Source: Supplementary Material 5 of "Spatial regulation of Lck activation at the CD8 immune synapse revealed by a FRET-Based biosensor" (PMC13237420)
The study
The authors use a FRET biosensor, TqLckV2.3, to follow the conformation of Lck in live mouse OT-I T cell hybridomas meeting antigen-presenting CHO cells.

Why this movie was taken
It shows the contact zone between a T cell and a CHO cell, live at 37 °C with a 63x objective. The file has no descriptive caption; the layout matches a figure panel of OT-I CxCP cells (CD8α mutated so it cannot bind Lck) with CHO cells presenting the OVA peptide on H-2Kb, but the exact cell line and peptide are not confirmed. Two side-by-side panels show the same region: left, Turquoise (Tq) donor fluorescence of the biosensor (cyan); right, FRET/Tq ratio in pseudocolour. A lower ratio means more open Lck, a higher ratio more closed; it is not a direct measure of kinase activity. Purple is Cy5 labelling the CHO cell surface. 57 frames; methods state images every 5 s; the printed clock reads 07:40 (probably min:s) at the end. Scale bar length not given.

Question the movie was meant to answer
Does the FRET/Tq ratio in the T cell change around contact with the CHO cell, and if so when and where?

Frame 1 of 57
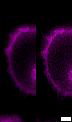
The CHO cell is waiting alone as the antigen-presenting partner: Cy5 outlines its surface as a continuous, uneven rim around a dim interior, and part of a second labelled cell lies at the field edge. No T cell is recognisable, neither as Turquoise donor fluorescence nor as a ratio signal, so contact has not begun in this view and there is no Lck reading yet. The brighter Cy5 patch deeper in the cell could be internalised label or folded membrane.

If this is the OVA pairing, the CHO cell displays that peptide on H-2Kb for the OT-I receptor. In T cells generally, Lck sits on the inner face of the plasma membrane and phosphorylates the receptor's CD3 and ζ tails, which then recruit ZAP-70. Csk phosphorylates Lck's tail at Y505, favouring the closed form; CD45 removes that phosphate, and Y394 phosphorylation stabilises the open, active form. CD8 normally carries Lck to the same MHC that the receptor binds. If these are CxCP cells, that link is broken and Lck must reach the receptor as free kinase.

The experiment asks whether contact opens Lck, lowering FRET/Tq, and whether any change stays at the interface or spreads through the cell.

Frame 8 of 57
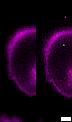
The CHO cell is still without a visible T-cell partner, but its surface is remodelling. The small protrusion on its outer flank flattens into a smoother contour, and a low shoulder appears further down the same side and persists. This probably reflects ordinary actin-driven ruffling and retraction, since no donor-positive cell touches the membrane. The Cy5 rim also becomes thicker and brighter along the upper flank, most clearly late in the interval. Membrane folding or tilting could do this by placing more labelled surface in the optical section, but a small focus shift could too, so it is not evidence that more H-2Kb has reached the surface. The deeper Cy5 patch stays in place, which fits a stable internal or folded-membrane pool.

The isolated ratio specks change place from frame to frame and have no matching donor-labelled cell; they are probably noise where donor signal is near zero. Lck conformation therefore remains unread.

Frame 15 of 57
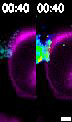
A T cell has found the CHO cell and is spreading on it, and Lck's ratio falls as it does. A small tip enters at frame 10, first registering only in the ratio map; Turquoise is visible from 00:00, when the tip has almost reached the Cy5 rim. By 00:20 it abuts the membrane, and by 00:40 it has broadened along the upper flank, with faint Turquoise reaching beyond the main contact. This is probably an actin-driven leading edge, perhaps helped by receptor engagement, though adhesion and ordinary crawling could do the same. The CHO rim bows slightly inward beside the contact, consistent with pushing, but its flank was already reshaping.

If the ratio map runs conventionally, the visible part of the T cell drops from about three-quarters of the way up the displayed scale at 00:10 to about one-third at 00:40, suggesting more open Lck. Dim, thin edges exaggerate this, but better-lit cytoplasm at 00:40 is low too. The paper's wider view of the same pair shows the contact-facing part falling between 00:20 and 00:40 while the rear of the cell stays high, even where donor is equally bright. That makes a local response at early contact plausible, although different membrane is also entering the view. The clock advances 10 s per frame.

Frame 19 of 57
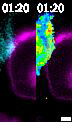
The T cell is converting its first touch into a broader, better-anchored contact. By 01:20 its body presses along the CHO upper flank, which looks flattened there, and Turquoise is brightest at the interface. Biosensor-bearing membrane may be gathering or folding at the contact: in other T cells a membrane probe carrying Lck's N-terminal anchor clusters rapidly at the synapse (PMC2211399). More of the cell entering the optical section would also brighten it.

The T cell also probes beyond the interface. A thin process shoots up past the CHO cell by 00:50, then widens over the next 30 s into a ragged sheet, while a shorter one appears below at 01:00. Actin-driven lamellar growth probably powers both.

Lck's ratio does not return to its first-touch level. It swings between frames, low at 00:50 and 01:10 and intermediate at 01:00 and 01:20, but stays below the high values of 00:10–00:20. The interface is intermediate, and Cy5 overlay partly masks it. In the wider view of the same pair, the contact-facing part remains lower than the rear of the same cell throughout. More open Lck toward the contact is therefore a reasonable reading, though it fills the leading part of the cell and is not confined to the interface.

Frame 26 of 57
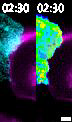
The T cell is wrapping round the CHO cell, turning a local contact into a broad, two-armed embrace. Its upper process hooks over the CHO cell at 02:10, folds down by 02:20 leaving a small gap, and by 02:30 has filled in as a thick lobe. The lower arm advances more steadily along the flank. Actin-driven spreading with adhesion probably zips the membranes together. The CHO surface yields, flattening under the main contact and forming a corner where the two arms meet, so the T cell is probably exerting force.

Turquoise brightens further at this growing interface, supporting biosensor-bearing membrane accumulating or folding there, though a thicker cell in the section could also contribute.

Lck's ratio in view holds at an intermediate level, still below that of first touch, with small low patches that recur but shift. The spreading arms show more high values, strongest in the thin sheet at 02:10 and reduced once it thickens, so low-signal noise probably contributes. The contact widens without a further fall at the interface. In the wider view of the same pair, the contact-facing part remains lower than the rear, so the early difference persists even though the contact itself does not stand out.

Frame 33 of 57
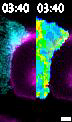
The T cell is now consolidating its grip, converting the two-armed embrace into a long, closely fitted contact. The lower arm creeps down the flank to the CHO cell's lower corner, mostly in small steps, while the blunt upper lobe thins from about 03:00 into a wedge pointing along the CHO roof. This probably reflects continued actin-driven spreading as adhesion draws the lobe flat. The CHO membrane's corner between the arms relaxes into a smooth curve, suggesting that force is spread over a wider interface.

Turquoise remains concentrated behind the upper contact while the T cell's deeper region dims, consistent with biosensor-bearing membrane gathering there or cell thickness shifting.

Lck's ratio becomes more uneven: a low patch recurs in the lobe at 03:20, 03:30 and 03:40, where donor is strong, so low-signal noise explains it less easily. It could mark locally more open Lck, but is modest and lies mostly behind the interface. High values in the dim deeper region and shifting spots in the lower arm remain less trustworthy.

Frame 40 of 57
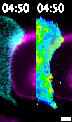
The T cell stops advancing along the CHO roof and begins probing around its lower corner instead. The upper wedge draws back slightly, mostly in small steps, and rounds into a fuller lobe by 04:40. The lower arm, after its edge has shifted back and forth, pushes out a thin process at 04:40 that reaches past the corner by 04:50. Local actin assembly below and contraction or cortical tension above probably drive this, while the long contact between them holds and the CHO outline barely changes.

Turquoise stays concentrated at the upper contact, now more compactly, supporting persistent gathering or folding of biosensor-bearing membrane there.

Lck's low-ratio patch in the lobe recurs throughout and is broader at 04:50, strengthening the case for locally more open Lck. Yet it still lies mainly behind the interface, which reads intermediate under the Cy5 overlay. High patches in the dim body fade after 04:30, but the T cell also fills the section better then, so reduced noise could contribute. Two frames cannot establish a cell-wide opening.

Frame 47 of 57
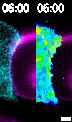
The T cell is shifting its mass from the upper lobe toward its lower body while keeping the long contact closed. The lobe shrinks down the CHO shoulder, mostly after 05:20, and the CHO membrane there rounds out, suggesting less local pushing. The lower process bends, blunts and re-extends under the CHO corner between 05:00 and 05:40, then is short by 06:00. This looks like actin-driven probing that finds no lasting advance.

Turquoise loses about a third of its brightness at the upper contact and gains about half in the lower body, so by 06:00 the two are alike. Biosensor-bearing membrane may be dispersing as a fold relaxes, though a change in cell thickness within the section would look similar.

Lck's lowest ratios move the same way. The lobe patch persists to about 05:20, then breaks up; high values occupy the lobe's deeper part until 05:50 and fade by 06:00. The lower body, facing the newer part of the contact, becomes evenly low. Brighter regions tend to read lower, but the lower body stays below the lobe even where donor is equally bright, so noise alone does not explain it. Lck there may be more open. The low zone fills the body rather than tracing the interface, which remains largely intermediate.

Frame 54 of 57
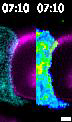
The T cell is now reaching beneath the CHO cell while withdrawing further from the upper shoulder. The lower process lengthens past the corner by 06:10 and points partly away from the CHO surface until 06:50. By 07:00 a thin tip reaches along the underside, and at 07:10 it remains extended as a ragged, flatter foot. The upper lobe shrinks in small steps, yet the long contact stays closed. Actin growth below and contraction above probably redistribute the cell.

Turquoise is no longer concentrated at the upper contact, where it is now no brighter than in the lower body. The gathered or folded biosensor-bearing membrane there has therefore largely dispersed or left the optical section, although adhesion holds.

Lck's high-ratio patches in the deeper lobe peak around 06:10–06:20 and fade, so by 07:10 the lobe reads about as low as the interface; smaller high patches appear mid-body. The lower body stays low throughout. The new foot reads mostly low-to-intermediate by 07:10, but it is thin and dim, so open Lck there is uncertain. The visible interface slips a little lower together with the lobe, which fits a change across much of the visible cell better than one confined to the contact.

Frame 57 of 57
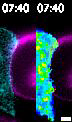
The T cell gives up its reach beneath the CHO cell and redirects its lower end away from it. The foot shortens and swings outward by 07:20, is a dim, ragged remnant at 07:30, and by 07:40 a broader process points toward the second Cy5-labelled cell without clearly touching it. Adhesion under the CHO cell probably failed while actin pushed out a new protrusion, so that reach was transient. The long contact stays closed even though Turquoise at the upper contact has fallen to little more than half its level at 05:00, so the T cell remains anchored without a lasting concentration of biosensor there.

Lck's ratio ends low across most of the visible cell, interface included, with scattered high patches. These fade at 07:30 and return at 07:40 over much of the cell at once, like frame-to-frame flicker. The thin foot's low reading is unreliable, and the thicker new process is mixed with a low, dim rim. Across the movie the ratio falls sharply as the first contact spreads, partly recovers, then drifts lower after about 04:40. Only the early fall is plausibly tied to contact. The later one is not confined to the interface and could include slow bleaching of the FRET acceptor. Cy5 overlay and the partial view limit any finer reading.

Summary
T cells find antigen by pressing membrane against a presenting cell, where Lck can phosphorylate engaged receptors. Here the CHO cell ruffles alone until a biosensor-bearing T cell appears at frame 10, nearly reaches the Cy5 rim at 00:00 and abuts it by 00:20. The contact broadens by 01:20. An upper process, out by 00:50, folds over the CHO shoulder by 02:30 while a lower arm advances along the flank, giving a long contact by 03:40. The CHO surface flattens and bends, so the T cell probably exerts force, with actin growth and adhesion the likely drivers. From about 04:40 the upper lobe rounds and then retreats. The lower end probes under the CHO cell, most extensively at 07:00–07:10, then swings toward a second labelled cell by 07:40, while the main contact stays closed. Turquoise concentrates at the upper contact from about 01:00 to 05:20, then fades there. Lck's ratio falls during the first spreading, partly recovers, and drifts lower late.

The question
Partly yes. If the map runs conventionally, FRET/Tq in the visible T cell falls from about three-quarters of the displayed scale at 00:10 to one-third at 00:40–00:50, returns to an intermediate level (01:20–04:30), then settles near one-third from about 04:40. The companion movie (Supplementary Material 6) shows the same pair with the whole T cell in view. There the contact-facing part falls from 00:20 to 00:40 while the rear stays high, even at equal donor brightness; the rear falls later, mostly by about 04:50. A local early opening of Lck that later involves the whole cell would fit. However, the leading part was already lower than the rear before touch, and the whole-cell ratio was already declining before contact at a similar overall pace, so polarity and acceptor bleaching are alternatives, particularly for the late fall. The interface itself never stands out as a separate low band, and Cy5 overlay may mask it. No matched control was available. Earlier work found that active Lck did not increase after receptor engagement and cited FRET data showing no conformational change (PMC2996607), so the point remains contested.

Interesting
First, Turquoise gathers at the upper contact and then disperses while the contact stays closed. It peaks around 02:00–05:10 and by 07:00 is no brighter than in the lower body. The rise and fall are clear, and the rest of the cell does not fade in parallel, so bleaching is not the cause. Lck biosensor may cluster and release, or a membrane fold may relax. An inert membrane dye alongside the biosensor, imaged in z-stacks, would separate these.

Second, the T cell stays anchored above while its lower end reaches under the CHO cell, withdraws and turns away (06:10–07:40). Adhesion and actin may be regulated separately in different regions. The movements are clear; the mechanism is a guess. F-actin and LFA-1 reporters, null-peptide CHO cells and integrin blockade would test it.

Third, the CHO rim looks thin and dim along much of the contacted flank but bright on the roof. Tight contact might exclude labelled surface molecules, but I doubt it: part of the flank was thin before contact, and in the wider view the uncontacted far rim fades even more. Bleaching, tilt or focus is more likely. Comparing Cy5 with a lipid dye in 3D, before and after contact, would test it.

